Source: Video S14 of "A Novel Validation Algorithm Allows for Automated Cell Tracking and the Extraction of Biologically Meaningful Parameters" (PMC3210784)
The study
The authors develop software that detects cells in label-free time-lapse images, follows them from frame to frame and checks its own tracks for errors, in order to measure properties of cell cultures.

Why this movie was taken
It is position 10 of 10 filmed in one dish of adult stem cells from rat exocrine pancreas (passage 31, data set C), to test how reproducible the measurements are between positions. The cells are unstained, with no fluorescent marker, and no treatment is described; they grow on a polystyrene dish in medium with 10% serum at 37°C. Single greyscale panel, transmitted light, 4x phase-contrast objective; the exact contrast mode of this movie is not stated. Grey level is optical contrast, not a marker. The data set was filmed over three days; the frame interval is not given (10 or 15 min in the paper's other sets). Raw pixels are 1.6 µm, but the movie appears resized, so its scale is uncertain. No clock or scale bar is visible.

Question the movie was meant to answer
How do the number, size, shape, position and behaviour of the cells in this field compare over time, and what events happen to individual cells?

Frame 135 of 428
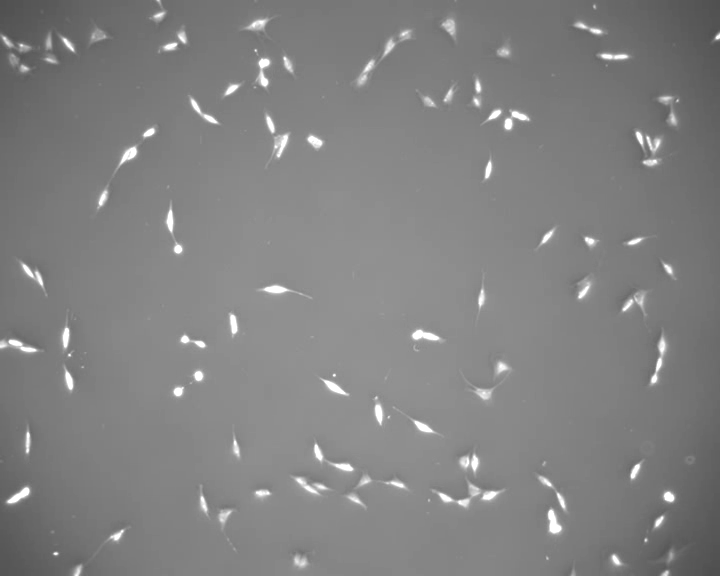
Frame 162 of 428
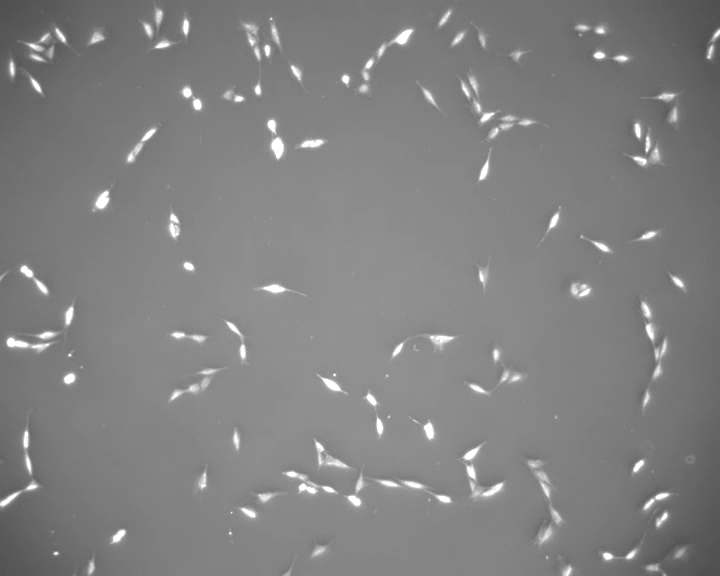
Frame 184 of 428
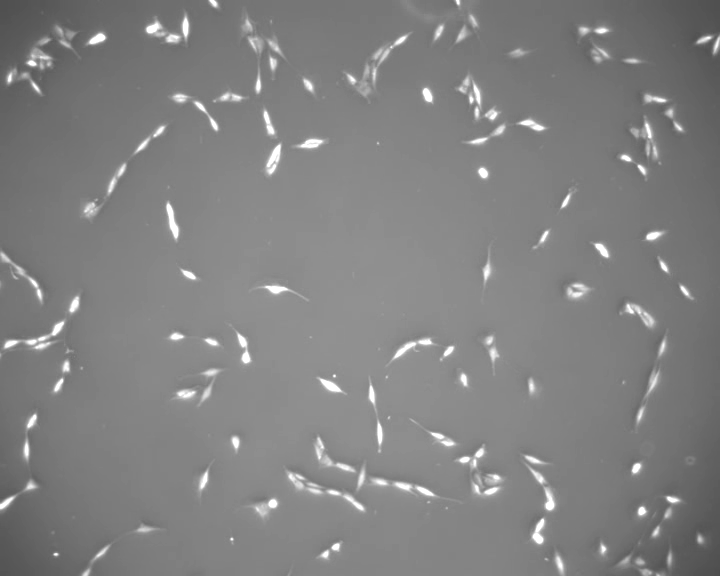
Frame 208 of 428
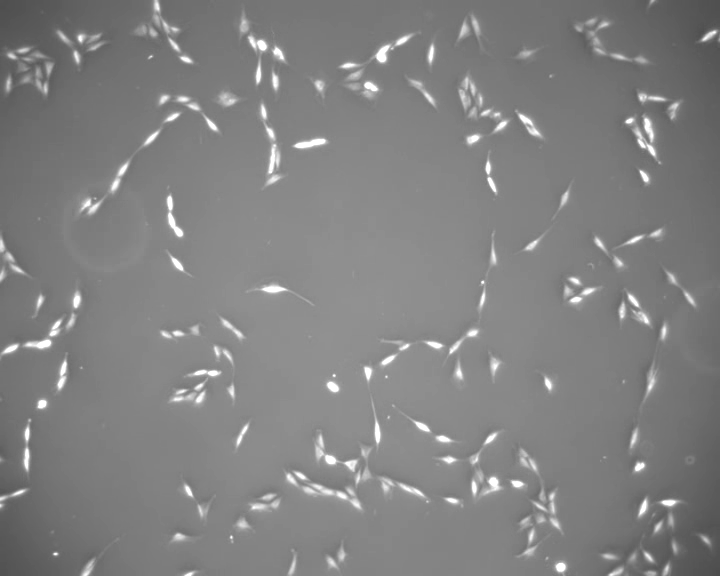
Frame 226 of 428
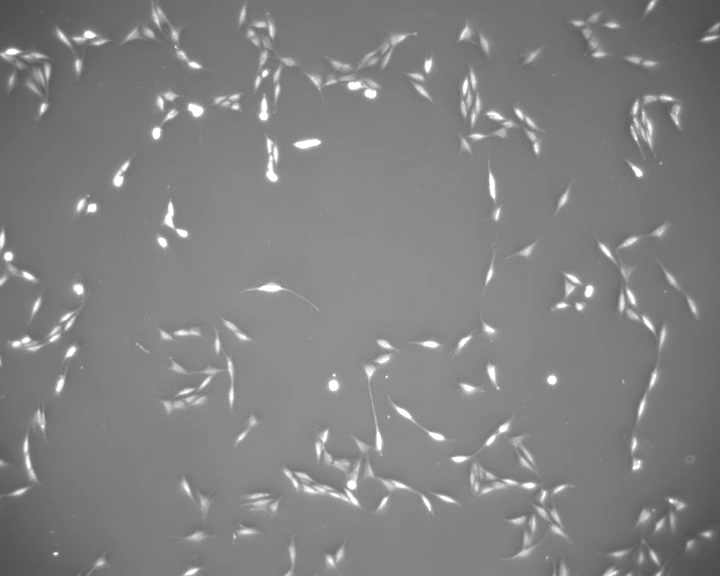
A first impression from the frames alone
A small clone stays bright and nearly constant in number while its surroundings multiply. The frames show a Y-shaped group of roughly four cells at about 226 to 245 that is still only about half a dozen bright, thick cells at 428. The field rises from roughly 255 to about 1,200 cells over the same period. Crowding cannot explain it, because the group borders open plastic. Earlier, in the V-shaped pair, one member divided at 135 to 140 while its partner did not. Slow cycling shared by the group, perhaps inherited, is an inference; loss of daughters by migration or a local effect of isolation are alternatives.

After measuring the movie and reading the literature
Small cell family grows slowly: two cells stall
A small isolated family of rat pancreatic cells ends with about ten cells, not six, and it lags because two of its four mid-film cells apparently stop dividing, which is within ordinary variation between families in this dish.

The first reader saw a small isolated family stay bright and almost constant in number while the field multiplied. The family is real, but its constancy is largely a counting problem. The founder divides at about frame 27. Its lower daughter divides by 138. The upper daughter, said not to divide, rounds at 146, and three bodies stand where two had been by 158-164. Four cells are present at 226. Six further divisions follow, at about 236, 249, 306, 326, 351 and 356, and about ten cells are present at the end.

So the family grows about 2.5-fold from 226 to 428 while the field grows 4.4-fold, from 274 to 1,195 detections. It lags but is not static. At 226 its size, four, is the median of 46 inner founders. After 226, 17% of 207 neighbouring foursomes also leave ten or fewer descendants. That tracker loses some cells, which biases its families low; in an idealised simulation such a lag is rarer, 0.03-3.9%.

The lag is not shared by the group. Cycles of dividing branches are about 70 to 124 frames, and the first two match the field's early doubling of about 116. Two of the four cells show no division up to 428: at least 276 frames if identities hold, 190 if each was swapped during contact. At the roughly 10 min per frame inferred from Fig 13B, this is about 32-46 h. The tracker also finds two cells with one descendant each, but names a different pair, so which cells stalled is not settled. A pause or exit in part of one lineage is the best reading. Cause, permanence and sisterhood are untested; a third cell overlaps the division at 146-164 and pixels are clipped.

Isolated cells are brighter throughout the field; the brightest bodies in this family exceed even the sparse 90th percentile. Yet brightness predicts fewer descendants in none of three fields. Video S5 holds one similar untraced clump; Video S13 showed none in six frames.

The source paper reports broad cycle times with long outliers and symmetrical siblings, but this clone is not described in the parts read. Its complete-path rule leaves out cells that never divide (inference). Non-dividing cells within stromal colonies and spontaneous quiescence are documented. This is one more example of a known behaviour, without a marker to tell quiescence from senescence or differentiation. The useful next step is to count undivided cells over all ten positions, treating unfinished paths as censored.

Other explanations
A. Slow cycling shared and inherited by the whole clone (about 10%). Against: the first cycles (110, about 124 frames) match the field's own early doubling of about 116 frames; later ones are about 70-111; median family size at 226. For: the family does lag after 226.
B. Local effect of isolation (about 10%). For: isolated cells are brighter. Against: other cells of the same isolated group divide; density is only weakly related to descendants (rho 0.15, 0.10, 0.07).
C. No arrest: the two cells are mistaken through swaps or a division hidden by overlap, and the lag is chance (about 12%). For: disagreement of eye and tracker; clipped pixels. Against: no rounding of the two bodies in the frames viewed, which are every 6 to 8 frames for much of 250-428 although rounding can last only about 3-5; the final count of about 10 leaves little room for a hidden division.
D. Loss of daughters by migration (about 3%): no cell was seen leaving in the frames viewed; the daughter that stayed in the network below is counted.
E. Faulty division of the upper cell at 146-164 giving two thick arrested daughters is a special form of the best explanation (about 10%). For: a prolonged rounded clump with vacuole-like structure. Against: a third cell overlaps it, so it cannot be read.
Miscounting of touching bright cells explains the first reader's 'half a dozen'.

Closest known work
Nearest: PMC13473582 (passages opened): 32 lineage-traced human bone marrow stromal colonies differing, between and within colonies, in number of non-dividing or dying cells and in cycle times; G0 defined by an 84 h threshold against a 20 h mean. Same kind of event; different cell type and a stricter criterion than the at most 46 h here. What is left as new is only a single example in rat pancreatic cells.
PMC6447157 (passages opened): asynchronous division and senescence drive differences within a stromal colony; cell contacts do not predict them.
PMC8703172 (passages opened): spontaneous quiescence in culture, with daughters deciding differently, seen with p27 and Cdt1 reporters that are missing here.
PMC3210784 (source; opened): same culture, broad cycle times, long outliers, no mention of this clone in the text read.
PMC6299096 (search opening only): lineage correlation of cycle times.

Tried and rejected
Brightness as a mark of slow cells: descendants over frames 200-330 for the brightest fifth against the rest were 2.66 vs 2.88 (main), 3.08 vs 2.81 (S5), 2.73 vs 2.96 (S13); p = 0.17, 0.30, 0.90. In the sparser half, families of one or none were 45 vs 29%, 12 vs 28% and 34 vs 23%: two fields lean one way, one the other. Rejected as a general rule; tracker errors could hide a small effect or rare cells. Another bright group in the main movie (x 310, y 150) became a small bright bundle touching its neighbours: a loose parallel, not traced. Duplicated frames: none. Simulated families: depends on assumed spread, so the field's own foursomes are the better comparison, although they are biased low by lost cells.

